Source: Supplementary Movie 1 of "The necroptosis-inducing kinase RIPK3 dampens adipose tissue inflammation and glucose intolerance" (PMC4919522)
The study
The authors feed mice lacking Ripk3 and control mice an obesity-inducing diet, and examine glucose handling, fat-tissue inflammation and cell death. They also use cultured cell lines to study forms of programmed cell death, including apoptosis and necroptosis.

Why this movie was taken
It is part of the cell-culture work on responses to the cytokine TNF. Mouse L929 fibroblasts in a 12-well plate were filmed in one transmitted-light, greyscale panel (phase-contrast appearance; no fluorescent marker is mentioned) at 37 °C and 5% CO2. This movie is TNF (20 ng/ml) without the caspase inhibitor zVAD; a companion movie has zVAD added before TNF. The methods describe 1 h of imaging, then 1 h with zVAD or solvent (DMSO), then TNF; whether the printed clock starts at TNF addition is not stated. Images are stated as every 3 min; the clock runs from 0 to about 8 h over 138 frames (about 3.5 min per frame). Scale bar 50 µm.

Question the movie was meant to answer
How do the shape and survival of L929 cells change over time with TNF, and if any cells die, what form of death does their morphology suggest?

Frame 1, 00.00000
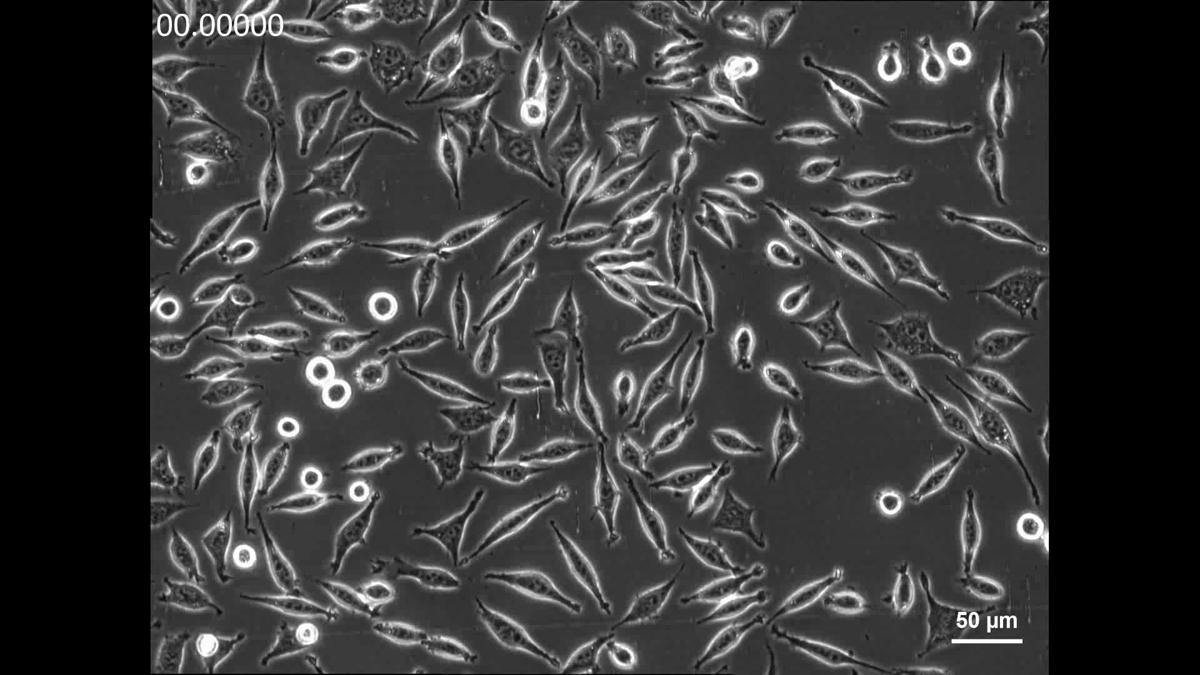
These L929 mouse fibroblasts are healthy, attached and subconfluent, giving a baseline for judging what TNF does to them. Most are stretched into spindles by adhesions at their tips and an actin and microtubule skeleton inside, and a few are spread flat and polygonal with nuclei and nucleoli visible. Their smooth, intact outlines and phase-dark bodies suggest sealed membranes and normal volume control. A minority are round and strongly refractile. Some are probably in mitosis, when fibroblasts release most of their adhesions, but others could be newly settled or already dying, and one frame cannot separate these. Several short, teardrop-shaped cells are probably partly attached or retracting.

From other work, TNF binding to TNFR1 first assembles a RIPK1-containing complex that drives NF-κB survival signalling. If that restraint fails, caspase-8 can trigger apoptosis, or RIPK1 and RIPK3 can activate MLKL, which ruptures the plasma membrane in necroptosis. Caspase-8 normally restrains the necroptotic route, but L929 cells are known for being able to die by necroptosis with TNF alone. Here caspases are left uninhibited, so shrinkage with blebbing and fragmentation would favour apoptosis, whereas swelling and abrupt loss of refractility would favour lytic death. The clock may start before TNF addition, so this state may be untreated.

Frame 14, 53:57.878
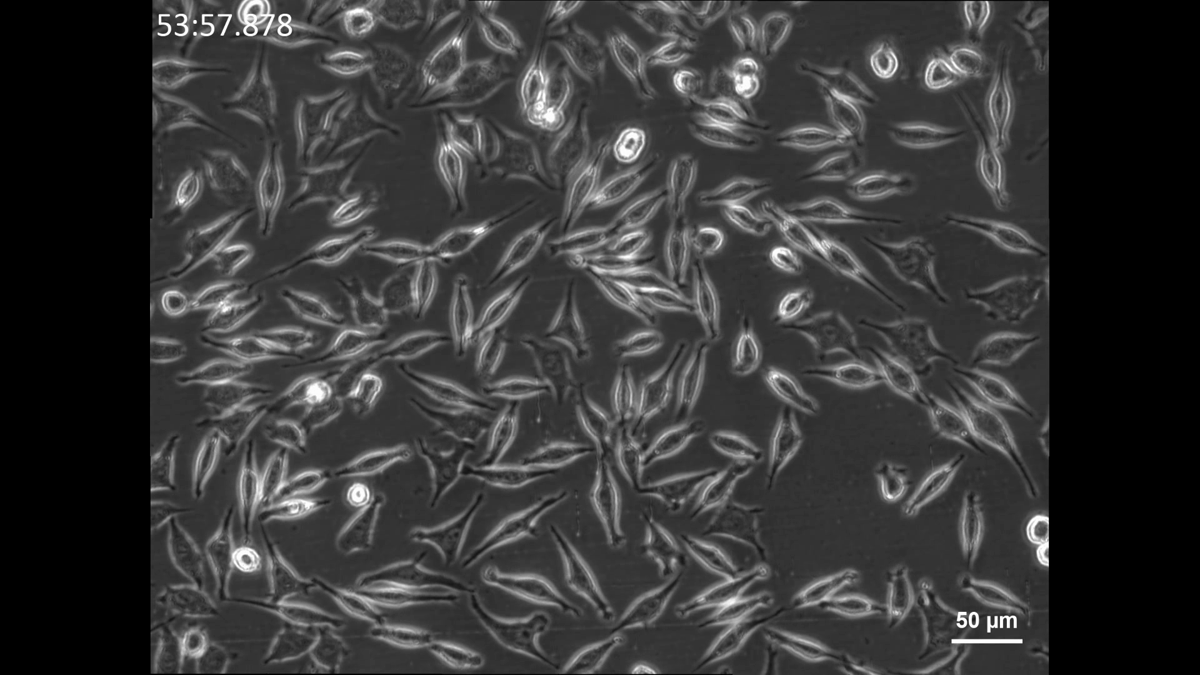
The fibroblasts are still cycling and attached, with no wave of death in this first 54 minutes. One round cell left of centre lengthens by about 7 minutes and has split into two refractile daughters by about 14. They have flattened side by side by about 37, as expected when a cytokinetic ring divides the cell and the daughters rebuild adhesions. A round neighbour divides by about 7 minutes and a third is two-lobed by about 14, so several of the refractile cells were mitotic. Another cell has rounded up above the central cluster and is now oblong, probably entering anaphase.

Most neighbours keep their spindle shapes. Imaging pauses for over ten minutes between 0:26 and 0:37, in this well and in the companion zVAD well on the same clock, and the field then returns slightly shifted and softer in focus. The faded nucleoli and doubled outlines are therefore not membrane failure. The pause may mark a reagent addition; if it was TNF, survival signalling probably still dominates. One round cell near the top and another at left centre have become bright and lumpy. They may be dying, but blebbing during division or overlapping neighbours could look similar.

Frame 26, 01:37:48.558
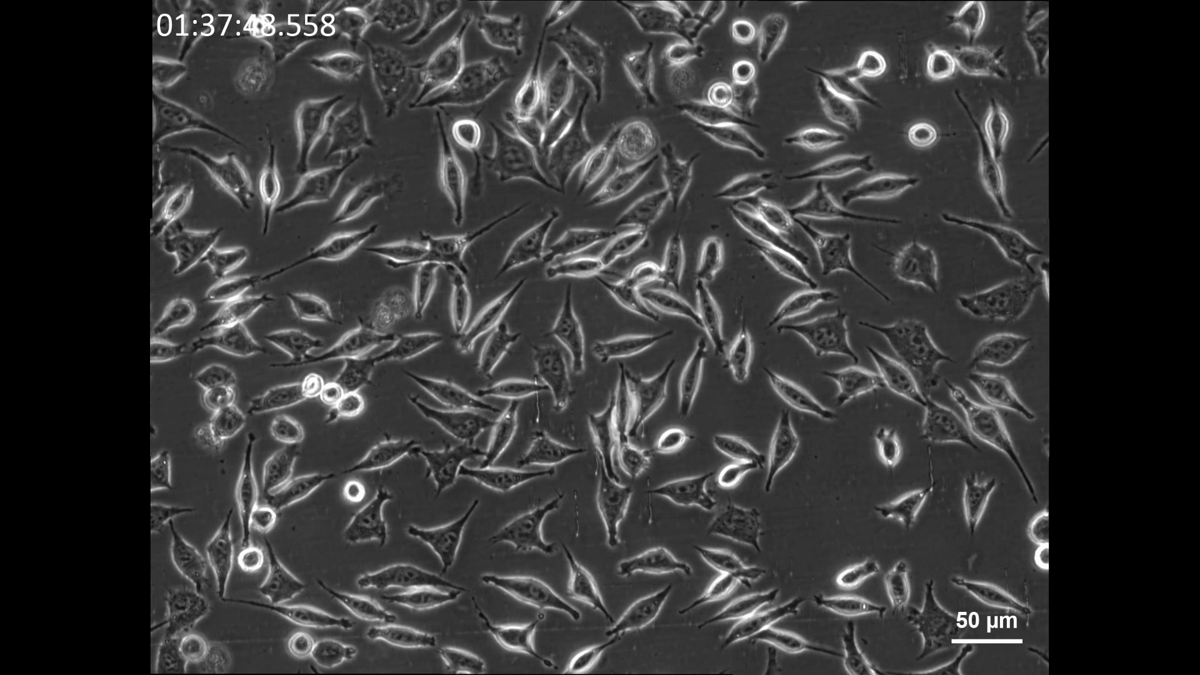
The first deaths look lytic, and they take attached cells as well as rounded ones. At upper left, a triangular spread cell draws in from about 1:10, is a swollen ring by 1:24 and a ghost by about 1:34. At left centre, the two daughters of the first division die together: one rounds by about 1:07, its flat sister swells by 1:20, and by 1:31 they form one pale, swollen body. The oblong cell above the central cluster did divide, but its bright daughters dim by 1:31, merge into one outline by 1:34 and are now a single pale, grainy body. Sisters stay joined by a cytoplasmic bridge until abscission, about an hour after it forms in other dividing cells [PMC10390626], so an open bridge could let them swell as one; this is a guess.

Loss of refractility with swelling within about 7 to 14 minutes suggests that water entered and dense cytoplasm escaped through a failing membrane. I see no breakup into apoptotic bodies. MLKL-driven necroptosis would fit, but morphology alone cannot identify it. The companion zVAD well has several swollen cells by 1:20, so TNF was probably present well before then, perhaps from the 0:26-0:37 pause. Most fibroblasts remain attached.

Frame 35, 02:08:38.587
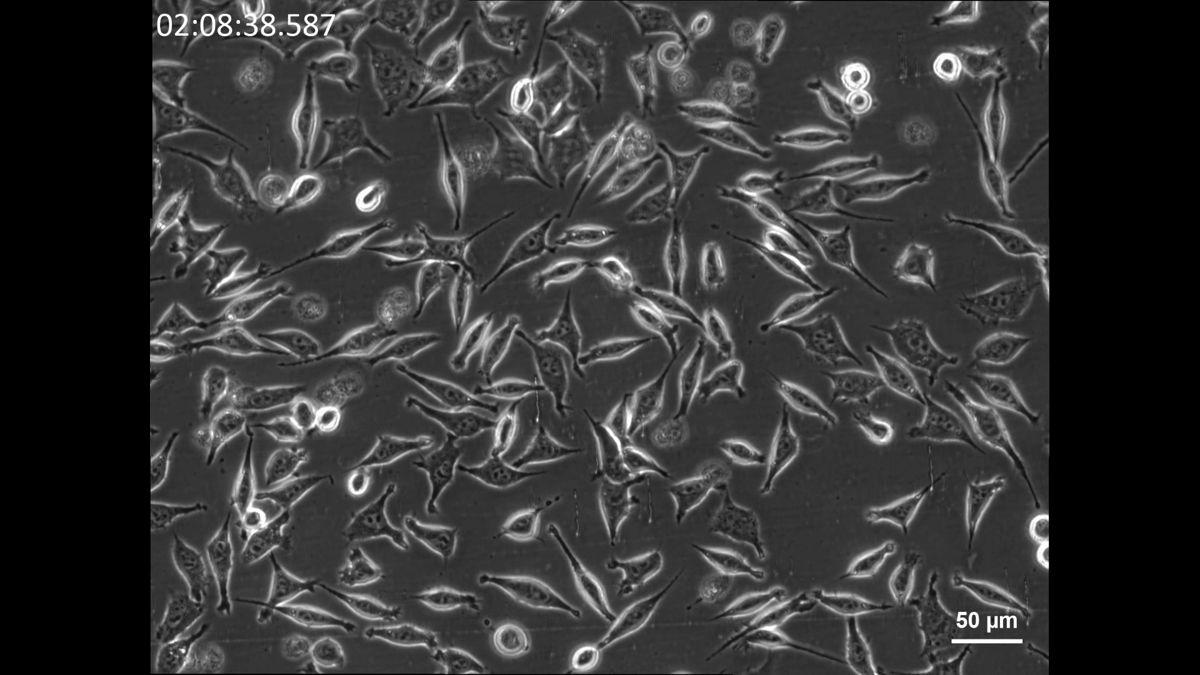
The lytic deaths continue among attached and rounded cells. A left-of-centre spindle rounded by about 1:54, became a pale ring by 2:01 and was a grainy ghost by 2:05. Rounding therefore came first, probably as adhesions failed, followed by swelling and loss of contents. The bright round cell above it showed the same steps more slowly, becoming a swollen ring around a central body by 1:48 and a ghost by 2:08. Several round cells near the top also paled, with no clear shedding of apoptotic bodies.

This stepwise swelling suggests ions and water entered before the membrane failed completely, as MLKL pores could cause, though other lytic injury would look similar. Continued deaths weaken the idea of a brief handling shock. In the companion well on the same clock, zVAD-treated cells lyse in the same form but much faster, so TNF is probably acting in both; caspase inhibition is known to speed TNF necrosis in L929 cells [PMC5085711]. Most fibroblasts here remain attached. The figure-eight at upper right is not a division: a spindle retracts against an already round neighbour by about 1:54.

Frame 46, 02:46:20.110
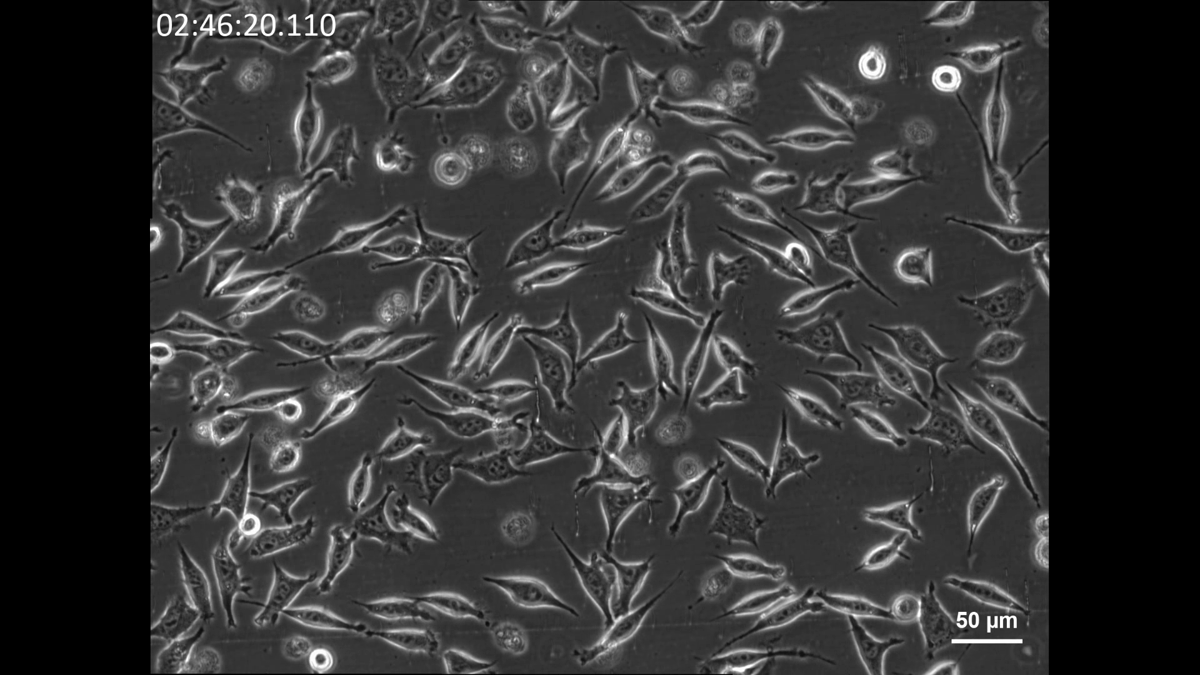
Lytic death is now taking more attached fibroblasts, scattered and out of step, while most of the population stays spread. A spindle at upper left kept its shape until about 2:32, shortened into a pale oval by 2:39 and is now a swollen ring. A cell below centre went from tapered to ring to grainy ghost between 2:08 and 2:22. Each cell thus seems to cross a threshold: a long, quiet delay, then volume control and adhesion fail within about 14 minutes. At lower right, another rounded up brightly by 2:39 and is now paling. I see no clear apoptotic fragmentation in these cells, so necroptosis remains plausible but unproven.

Rounding does not always commit a cell to death: the bright, lumpy cell near the centre flattened again by about 2:39. Nor does contact impose a shared fate: in the upper-right figure-eight, one of the two touching neighbours swelled and lysed by about 2:18 while the other remains refractile.

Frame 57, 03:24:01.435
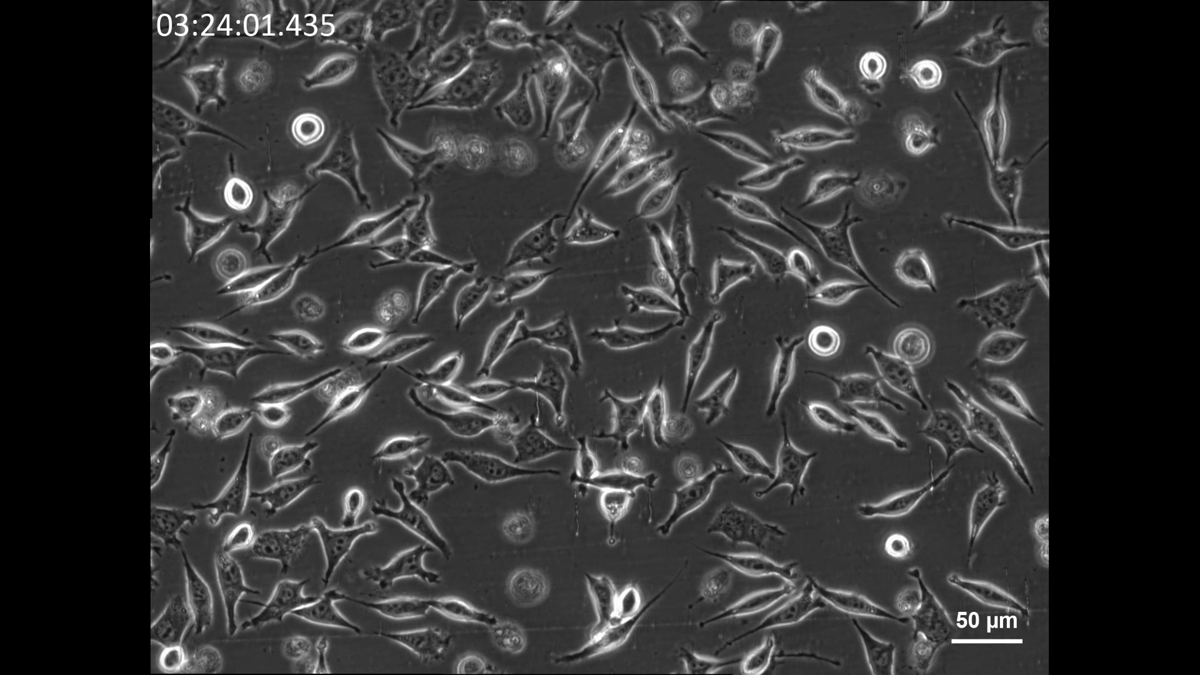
Lytic death keeps claiming scattered, well-spread fibroblasts, and detachment is not a required step. An upper-right spindle stayed attached by its tail at 3:17 while its body swelled and paled, and by 3:24 it was a flat ghost. This narrows the earlier view that rounding comes first: membrane failure can overtake retraction. Below centre, another spindle shortened by 3:10, rounded brightly by 3:17 and was a ghost by 3:24. That abrupt loss of contrast suggests cytoplasm escaping through a ruptured membrane, consistent with necroptosis, and none of these cells clearly breaks into apoptotic bodies.

Right of centre, two neighbouring polygonal cells pulled in their edges between about 3:00 and 3:17. One is now a pale, swollen ring, whereas the other remains compact and bright, so it may be in mitosis or at an earlier stage of dying. A round cell at upper left has stayed bright since about 3:03, with the same ambiguity. Most fibroblasts remain spread, and one that bunched up brightly near the centre at 2:53 has elongated again.

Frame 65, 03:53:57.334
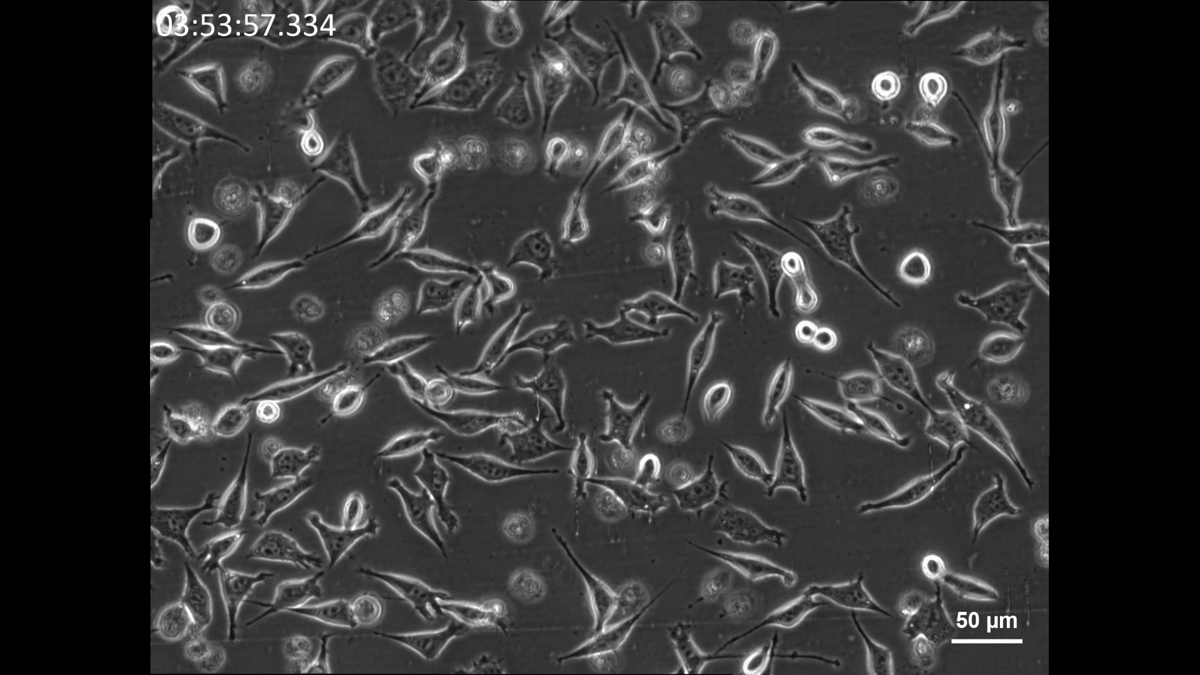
Division and lytic death now run side by side, so TNF signalling, if already under way, has not stopped the survivors cycling. The compact cell right of centre and the long-bright cell at upper left, both left ambiguous earlier, were in mitosis. Each is two-lobed by 3:37; the first is still a figure-eight pair, while one upper-left daughter has already begun to spread by 3:53.

Meanwhile at least six other cells lyse, out of step. Above centre, a spindle became a pale oval by 3:27 and a grainy ghost by 3:37; at far right, another paled and widened by 3:40, formed a ring by 3:43 and is now a ghost. The tethered cell below centre swelled by 3:37 and ruptured by 3:40. Swelling, then abrupt contrast loss without clear apoptotic bodies, still favours a lytic route, plausibly MLKL-driven necroptosis.

The new bright dumbbell right of centre is not a division: an elongated bright cell and the spindle touching it are both visible until 3:47, and the spindle has retracted against its neighbour by 3:50.

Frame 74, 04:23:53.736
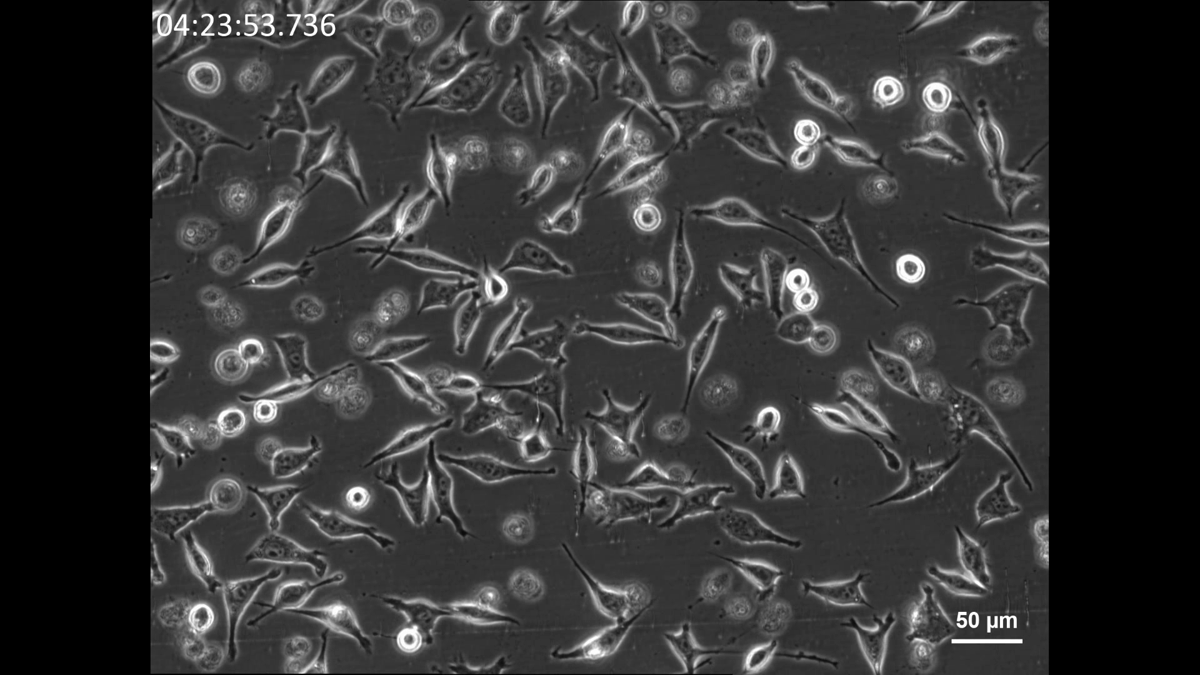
Lysis continues out of step while the newly divided cells try to settle again. In the figure-eight pair right of centre, one daughter spread flat by about 4:07; the other stayed round, paled from about 4:13 and is now a swollen ring pressed against its sister. Sisters inherit nearly the same cytoplasm, so the difference may reflect small variations in active death machinery, though the spread daughter has only just settled and its fate is open. Both upper-left daughters have spread again and look alive.

The oval cell below that pair rounded by about 3:53, was a swollen ring by 4:04 and a ghost by 4:10. The bright triangular cell at upper left has only now rounded fully. A right-edge cell went from bright ring to ghost between about 4:13 and 4:17. None clearly forms apoptotic bodies, so plausible necroptosis still leads.

A figure-eight alone is weak evidence of division. At upper right, one spindle rounded up by about 4:07, then by 4:23 a separate neighbour had apparently retracted against it.

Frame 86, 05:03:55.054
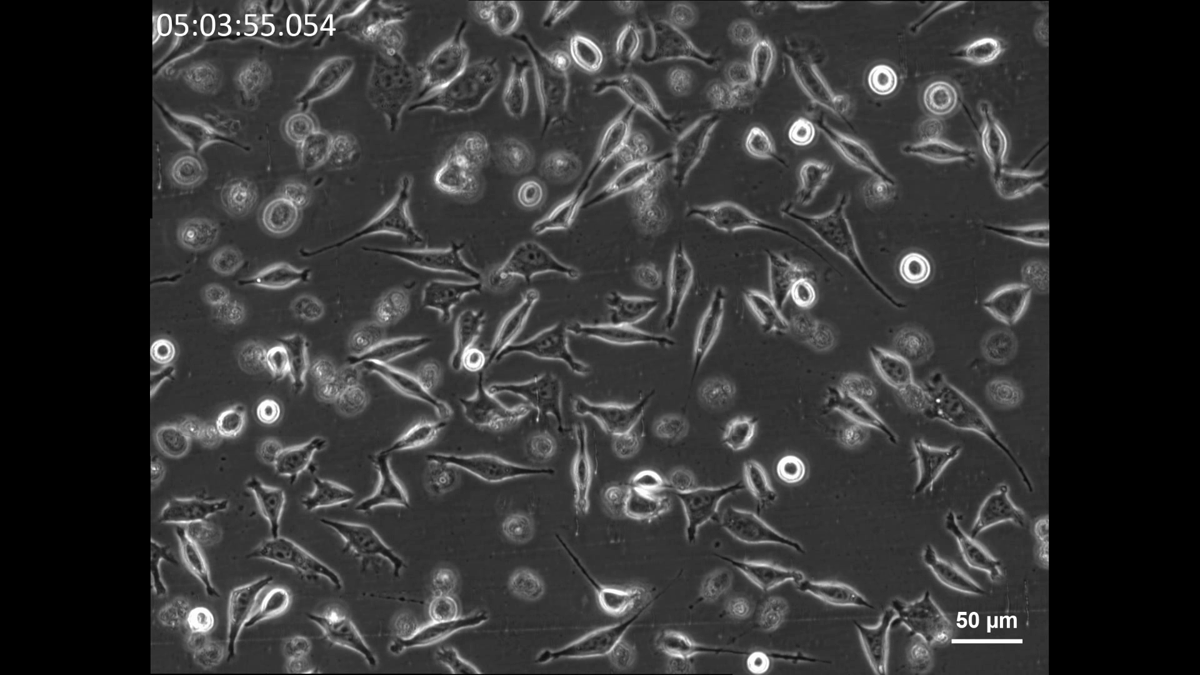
The fibroblasts keep dying by swelling and rupture, and daughters of one division now die together. Right of centre, the flat sister rounds off at about 4:30 and both sisters are ghosts by 4:33. At upper left, one of the two spread daughters rounds by 4:37 and has been a swollen ring since about 4:43, still touching its spread sister. A cytoplasmic bridge left open before abscission could carry ions or death signals between sisters, though this is a guess. By contrast, in the dumbbell made by two neighbours, one member lyses by 4:50 while the other stays bright.

The final collapse varies in speed. A bright teardrop near the centre and an angular cell below it rounded by about 4:30, paled into rings by 4:40 and were ghosts by 4:43. An upper-left spindle plumped up over about half an hour and only now is a pale ring. If MLKL is responsible, this spread could reflect pore number against repair; in other work, ESCRT machinery delays necroptotic rupture [PMC9622947]. None clearly forms apoptotic bodies.

Rounding remains a poor predictor: one cell at lower left flattened again by about 4:50. Many spread survivors remain.

